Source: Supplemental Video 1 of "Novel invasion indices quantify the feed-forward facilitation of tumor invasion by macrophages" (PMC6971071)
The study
The authors develop an image-analysis method, based on brightfield micrographs, to measure how tumour cells grown in 3D culture invade a surrounding gel, and use it to study communication between tumour cells and macrophages.

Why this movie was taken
It is part of the basic description of the 3D culture step, before any invasion assay. HT1080 human fibrosarcoma cells, dissociated from monolayer culture, are suspended in a drop of culture medium hanging from the lid of a dish. The methods give 500 to 2,000 cells per 25 µl drop, in medium with 0.24% methylcellulose; the number used for this movie is not stated. No gel, macrophages or conditioned medium are described for this step. Single panel, greyscale transmitted light, no fluorescent marker; cell material generally looks darker than the background. The printed clock (hh:mm:ss) runs from 00:30:00 to 34:00:00 over 68 frames, about 30 min apart. No scale bar is visible and the pixel size is not given.

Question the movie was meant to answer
How do HT1080 cells arrange themselves over time in a hanging drop, and on what time scale?

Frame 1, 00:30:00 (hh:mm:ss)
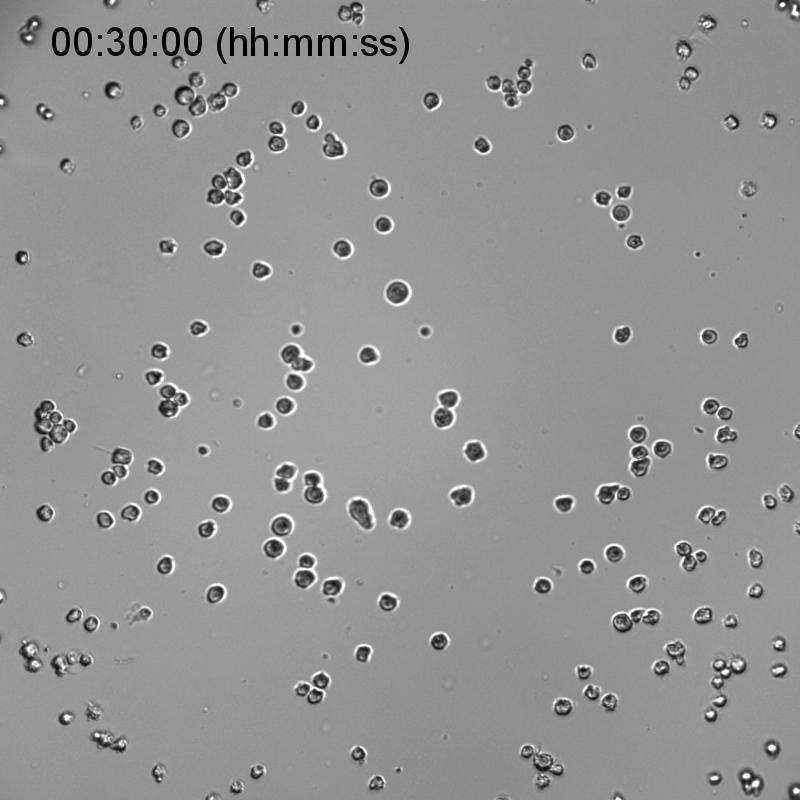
HT1080 fibrosarcoma cells, freshly detached from a culture dish, hang in a drop with no solid surface to spread on. Gravity should carry them to the curved liquid-air interface at the bottom of the drop, where the curvature funnels them together and methylcellulose thickens the medium and slows their movement. These mesenchymal cells probably have N-cadherin and integrins to bind one another directly or through fibronectin, but both systems may start weak: earlier studies used dexamethasone to induce fibronectin matrix assembly in fibrosarcoma cells and to raise cadherin and cohesion in HT1080 (cited in PMC3184095). Actomyosin contraction could then draw a loose group into a compact spheroid. The movie asks whether and how quickly that happens.

At 30 minutes, the population is still dispersed. Most cells are single and rounded, as expected when adhesions to a substrate have been lost, alongside pairs, short chains and a few clusters of up to about ten. Individual outlines remain distinct within these groups, so the cells touch without having compacted; some may be incompletely dissociated remnants or chance contacts. Many cells lie near one focal plane, suggesting they have already settled, while those toward the periphery look different in focus, probably because the interface curves upward there. Several cells have angular or lobed edges and one is elongated, which hints at active cortex, though a single frame cannot show movement. The smallest dark bodies are probably fragments or dying cells.

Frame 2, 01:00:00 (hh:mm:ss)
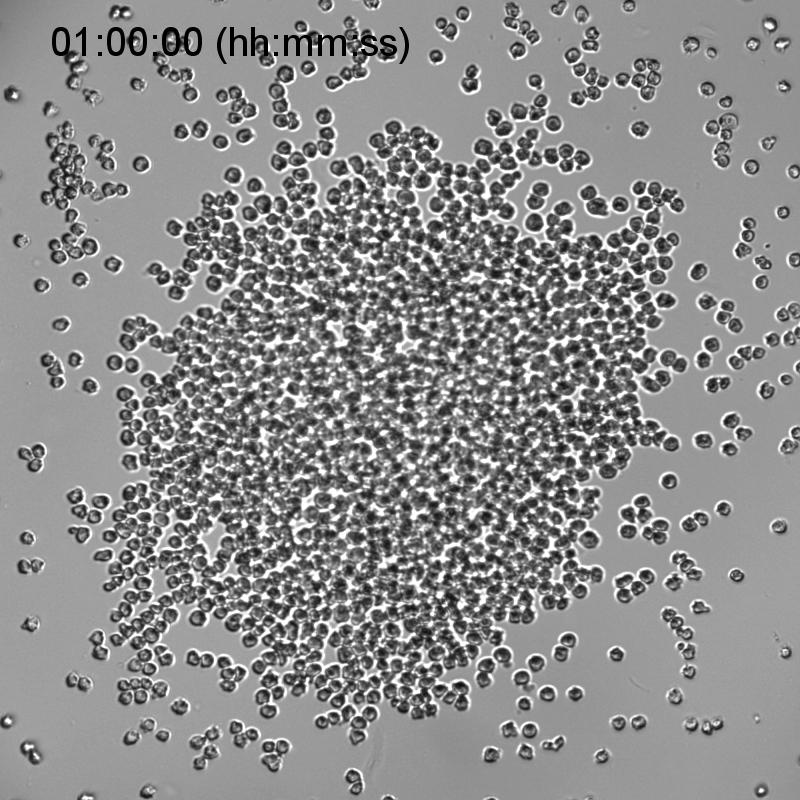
The cells have collected at the bottom of the drop as a broad, loose pile: fewer than two hundred were in view at 30 minutes, and there are now well over a thousand. Division cannot supply them, since HT1080 cells take most of a day to double, and crawling is far too slow without a substrate. Gravity is the likely driver, with cells raining down through the viscous medium and sliding along the curved interface toward its lowest point. A shift of the drop or field between frames could contribute. The earlier suggestion that many cells had already settled therefore applied to only a small minority.

The aggregate is still a crowd rather than a tissue. Cells overlap in several layers at its centre and thin to a single layer at its ragged edge, but remain round, with gaps between them. Adhesion may be starting where cells touch, but no compaction is visible.

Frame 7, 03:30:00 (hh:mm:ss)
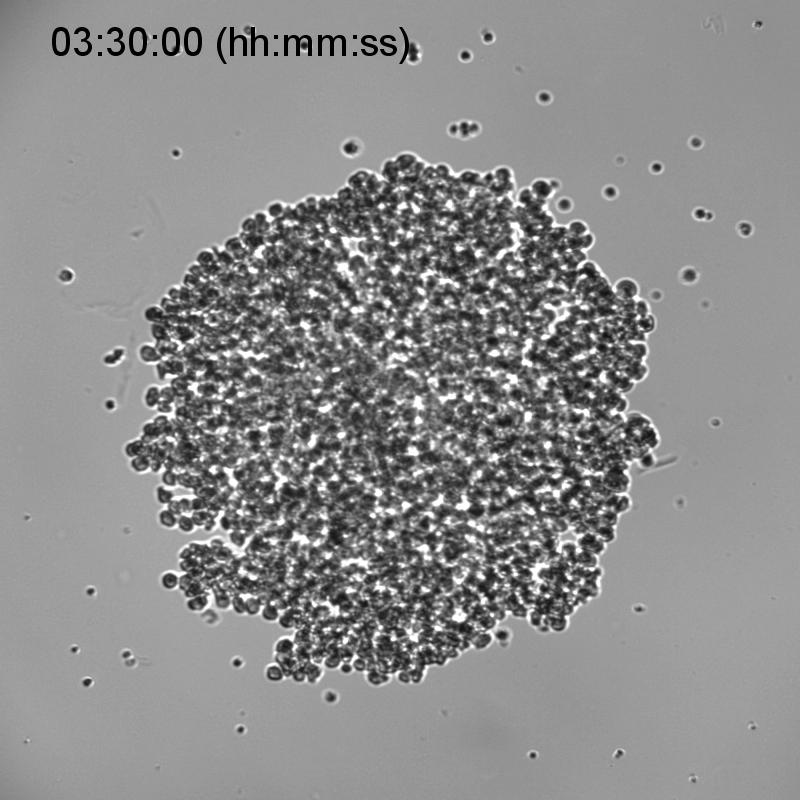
The HT1080 cells have finished gathering and are starting to hold together as one sheet-like aggregate. Nearly all the outlying cells and small groups joined the pile by about two hours, fitting continued sliding down the curved interface. After that its width hardly changed, so gathering was fast and any overall compaction is still slow. The bodies left outside are mostly smaller than intact cells, probably debris or dying cells that do not adhere.

Adhesion now seems to be taking over from gravity. Rim cells sit flush against neighbours along stretches of smoother edge, and individual outlines inside are harder to resolve, though overlapping layers also blur them. Over the last hour or so, the fine pores between cells have partly given way to longer clefts, and notches separate lobes at the margin. Settling alone should close such gaps; local clusters binding and contracting would open them. Cadherin or integrin-fibronectin contacts pulled by actomyosin are plausible, but unmarked here.

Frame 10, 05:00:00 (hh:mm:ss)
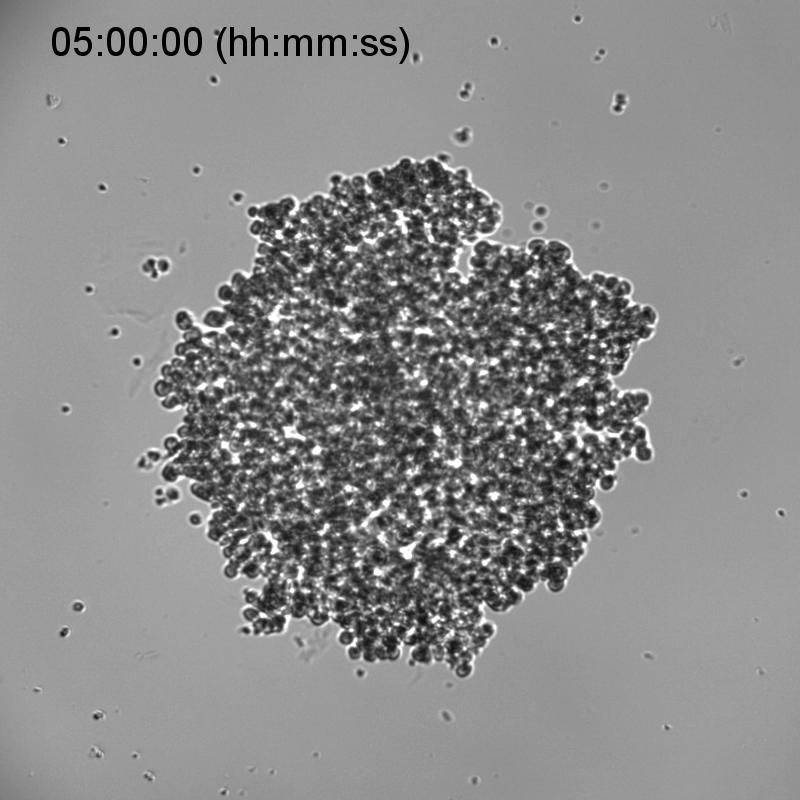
The HT1080 aggregate is pulling inward, but unevenly, as neighbouring cells bind into local clusters before the whole mass rounds up. Its projected area has fallen by about a seventh since 3:30, and its outline has gone from nearly round to indented. The pull tears weak places: at 4:00 a small hole showing bare medium opens just inside the rim, behind a marginal cluster, and by 4:30 it has closed again. Nearby, a shallow notch present at 4:00 and 4:30 has become a deep cleft between two cohesive lobes by 5:00. Gravity toward the bottom of the drop should smooth such an edge, so these openings strengthen the case for local contraction, probably actomyosin pulling on young cell-cell or shared-matrix contacts.

Those contacts are still easily rearranged. Internal gaps keep changing position and shape, and few can be followed from one half-hour to the next, although slow turning of the whole aggregate could explain part of that. Rim cells remain rounded and separately visible, so the population is cohesive but far from a compact spheroid.

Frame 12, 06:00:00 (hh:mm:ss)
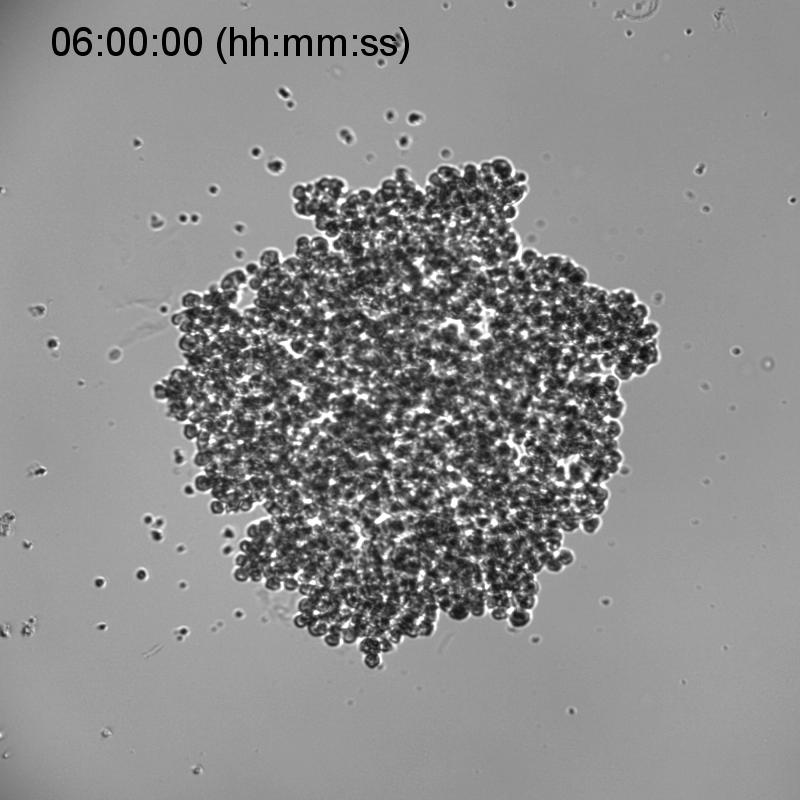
The HT1080 aggregate keeps compacting for half an hour, then pauses while its lobes rearrange. Its projected area falls by roughly another 6% by 5:30 and then holds to 6:00. The deep cleft of 5:00 opens by 5:30 into a broad step, and by 6:00 the upper lobe stands out on a narrower base, with indentations on both sides. Several lobes and notches shift the same way around the margin, by several degrees between 5:30 and 6:00. Part of their displacement is therefore slow turning of the whole mass, perhaps from drift in the drop, and it shows the lobes are coupled strongly enough to move together.

Two larger gaps inside the mass at 5:30 probably persist at 6:00, shifted with this turning, so some gaps last at least half an hour. Local contraction remains a plausible cause, with pull within clusters so far outweighing cohesion between them. Rim cells are still round, and a few bridge a new opening at the edge, consistent with adhesion without much flattening of contacts.

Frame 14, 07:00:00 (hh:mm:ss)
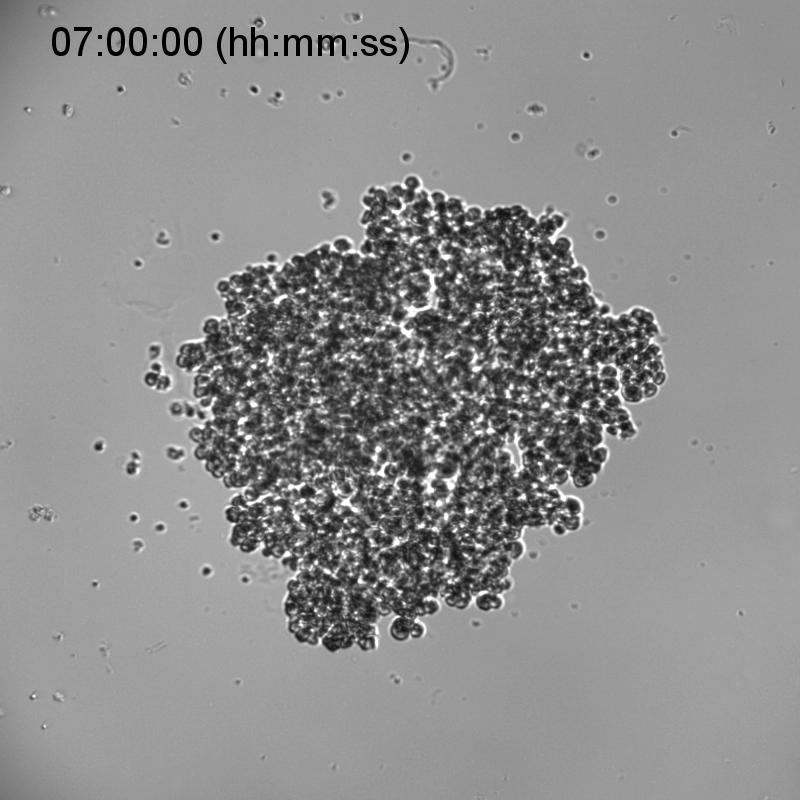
The HT1080 aggregate resumes drawing in, then its subunits partly separate again. Between 6:00 and 6:30 it shortens by several percent along one axis, the large internal gaps mostly narrow or close, and the opening bridged by rim cells disappears. The cells are probably pulling into tighter contact, though overlapping layers could hide some gaps.

By 7:00 the overall span has barely changed, but a curved cleft has opened around a cluster near the base of the upper lobe, and other gaps have appeared deeper inside. Lobes on the lower margin also stand out more sharply. Local contraction that strains weaker contacts between clusters would explain this, so cohesion seems to be gained and lost in turn rather than built up steadily.

The mass turns a little further, mostly before 6:30, while one recognisable curved piece of debris drifts the opposite way. A simple shift of the field is therefore unlikely; local flow remains possible. Rim cells are still round.

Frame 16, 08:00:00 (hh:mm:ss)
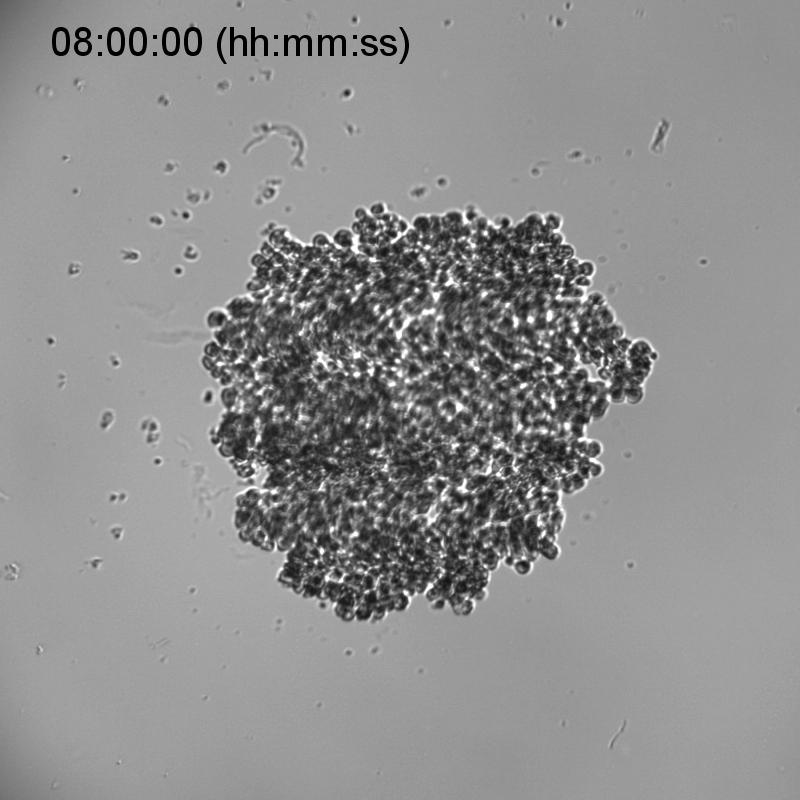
The HT1080 aggregate goes on contracting while one weak junction tears open and closes. By 7:30 the curved cleft near the base of the upper lobe has widened into a hole with bare medium visible through it, so cells in every layer there have parted. By 8:00 only narrow slits remain nearby. Local contraction outpacing cohesion, followed by cells pulling or sliding back together, fits this; drop flow or gravity could have helped close it.

Projected area falls by roughly a tenth over the hour, most of it after 7:30 as the hole closes, and the prominent upper lobe merges into a rounder outline. Such a loss of area without many cells leaving suggests tighter packing, more stacking, or both. Streaking across the interior at 7:30 and 8:00 looks like movement during exposure, so it says nothing about thickness. A cluster on one flank still hangs by a thin neck, and rim cells remain round: the aggregate is compacting, but not yet a smooth spheroid.

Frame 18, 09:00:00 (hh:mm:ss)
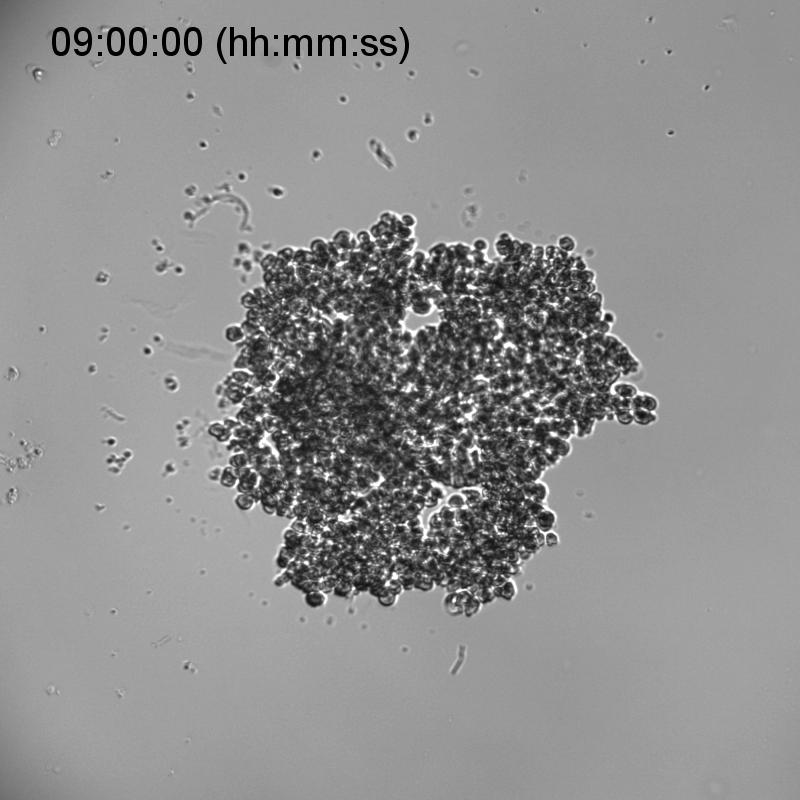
The HT1080 aggregate tears along new lines while it goes on contracting: its projected area falls by a further 8 or 9%, nearly the pace of the hour before, even as gaps open right through it. A hole at the base of the lower lobe at 8:30 becomes, by 9:00, a curved cleft around a cohesive cluster. A second hole showing bare medium has meanwhile opened near the opposite margin. The lower lobe now stands out between notches on both flanks, so the rounder outline of 8:00 was temporary.

Clusters probably tighten faster than their shared contacts strengthen, and the tears change place as contacts fail and re-form. Tearing and compaction at once is what contraction within clusters would give; a mass that was simply loosening should spread. Debris drifts much farther than the aggregate, so flow in the drop could also add strain. Elsewhere cohesion gains: the side cluster's thin neck broadens by 8:30, leaving only a few cells protruding at 9:00. Rim cells remain round.

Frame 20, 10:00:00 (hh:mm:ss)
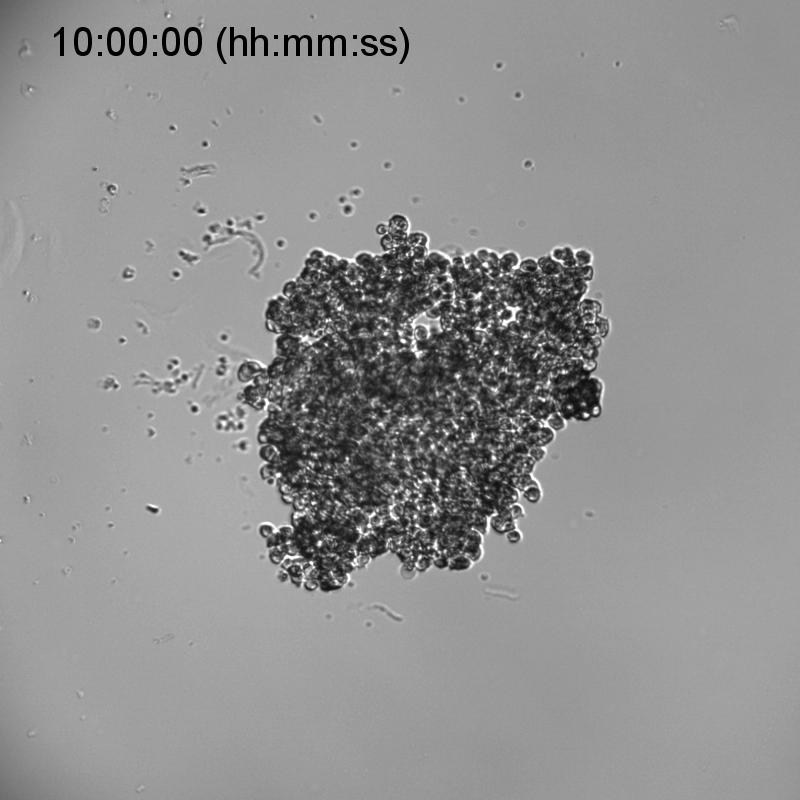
The HT1080 aggregate makes its strongest inward pull so far, and this time most tears close with it. By 9:30 the curved cleft around the lower cluster has shut, and the lower lobe is drawn into the main mass. Over the hour its projected area falls by about a fifth, more than half of that after 9:30, with no comparable loss of cells into the medium. Its cells must be packing or stacking more tightly, and the mass also becomes darker as light crosses more cells; actomyosin pulling on contacts that now bear more load is the probable cause.

The side cluster shows this locally: its protruding cells are drawn in between 9:30 and 10:00 to form a small, dense, dark clump. That fits cells piling up in depth, though dying cells could also look dark. A second dense cluster at the lower margin now stands out beside a new notch, so contraction still runs ahead of cohesion between some clusters. The upper hole persists, smaller and partly occupied by a cell, and most rim cells remain round.

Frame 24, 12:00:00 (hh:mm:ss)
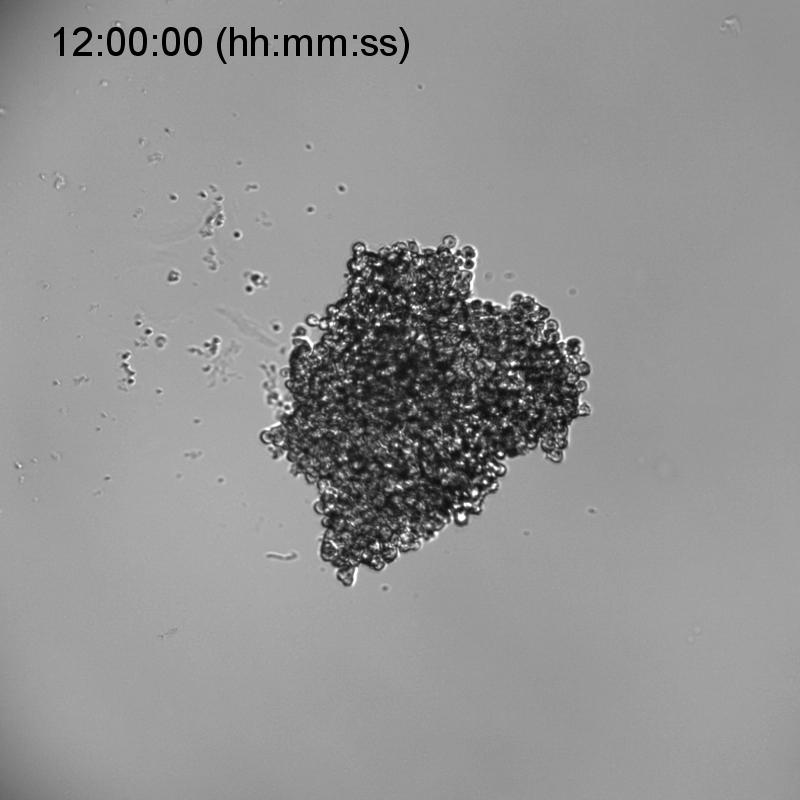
The HT1080 aggregate is starting to pull as one body: its projected area falls by more than a quarter over two hours, about half of it in the last half-hour, and no large hole reopens through it. Repair comes first. Cells fill the upper hole between 10:30 and 11:00, while a temporary gap opens near the lower notch and a curved seam marks off one flank. By 11:30 both have largely closed, and by 12:00 the two lower clusters have merged into one tapering lobe.

Contacts between clusters probably now carry more tension before tearing, letting actomyosin draw the cells into a thicker, darker stack; the abruptness of the last step suggests that folding or tilting of the sheet accounts for some of the lost area. The shape is still angular, with broad concave flanks between lobes and mostly round rim cells, so cohesion has outrun rounding. The dense side clump loses its darkness and blends into the margin by 11:00, which favours temporary piling over the dying cells I considered.

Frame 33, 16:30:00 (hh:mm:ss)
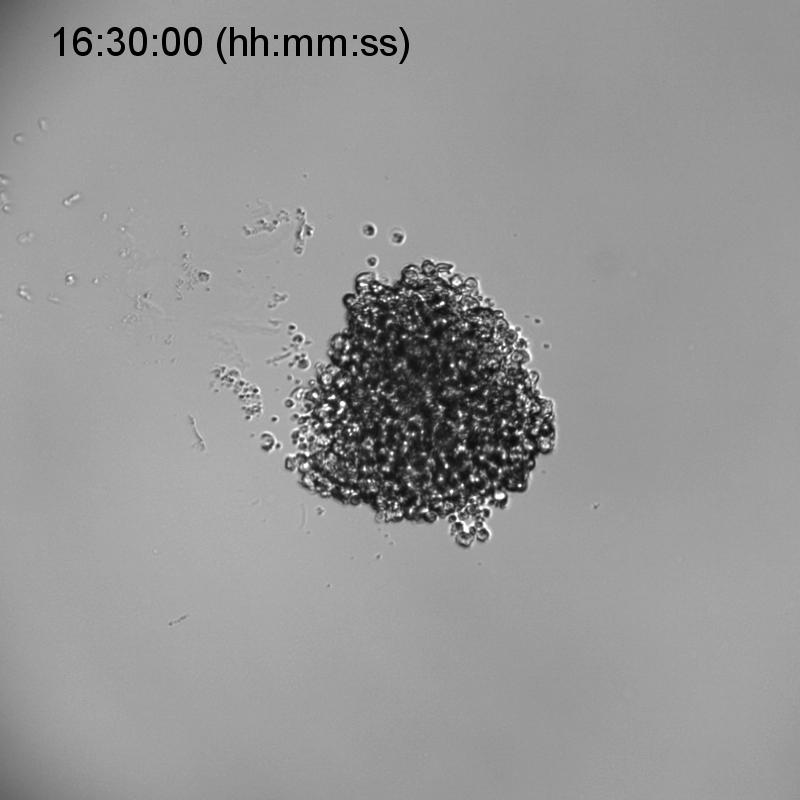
The HT1080 aggregate first stalls and tears, then passes from a lobed mass to a compact, blunt-cornered one. From 12:00 to 13:00 its projected area does not fall at all, and at 12:30 a hole opens at the base of a lobe, so contacts there still give way under the pull. By 13:30 cells have closed it and the broad concave flanks have largely filled in. No comparable hole is seen afterward, so cohesion probably now spans the former cluster boundaries. With the mass whole, shrinkage resumes and takes off about a quarter of the area, nearly all by 15:30.

Rounding fits cortical tension and adhesion acting together like tissue surface tension, as in other spheroids. Protrusions are drawn in: a chain of cells at 13:30 is a short clump by 14:30, and a corner lobe is absorbed by 15:30. Compaction then slows, perhaps as packed cells resist further squeezing.

Surface cells still bulge separately. A loose cluster hangs from the lower margin, and a few round bodies lie just outside at 16:30, possibly shed or dying cells.

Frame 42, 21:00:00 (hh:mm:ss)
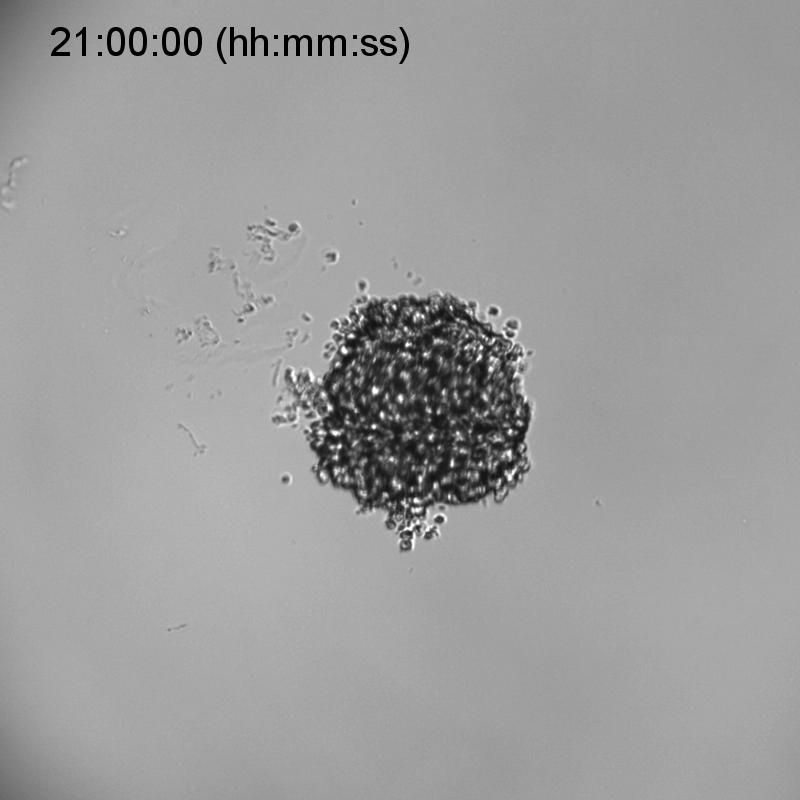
The HT1080 aggregate rounds up, losing roughly another sixth of its projected area. It shrinks gradually and no hole opens. Corners are drawn in one after another: the notches around the side lobe at 17:30 largely fill by 18:30, and the remaining point on that flank is absorbed by 21:00. This strengthens the case for surface-tension-like behaviour, with actomyosin and adhesion probably maximising cell contacts. The outline is nearly round by 21:00, but depth is not seen: in two mammary lines, aggregates that were still discs at 24 hours became spheres only by 48 (PMC6361217).

The mass also swings as one body, about 20 degrees one way from 16:30 to 17:30 and about as far back by 18:30. Its outline and inner texture turn together, so cells largely keep their neighbours over half an hour. The interior streaks at 20:30 and 21:00 are shared by the loose clumps outside, so they show wobble during exposure rather than elongated cells, and the smoother rim then is not good evidence of flatter contacts.

Not every cell is drawn in. Small round bodies form loose clumps on one flank and the lower margin. The lower clump swings with the mass, so it is attached, though too weakly to be pulled flush; these are probably dying or poorly adhesive cells.

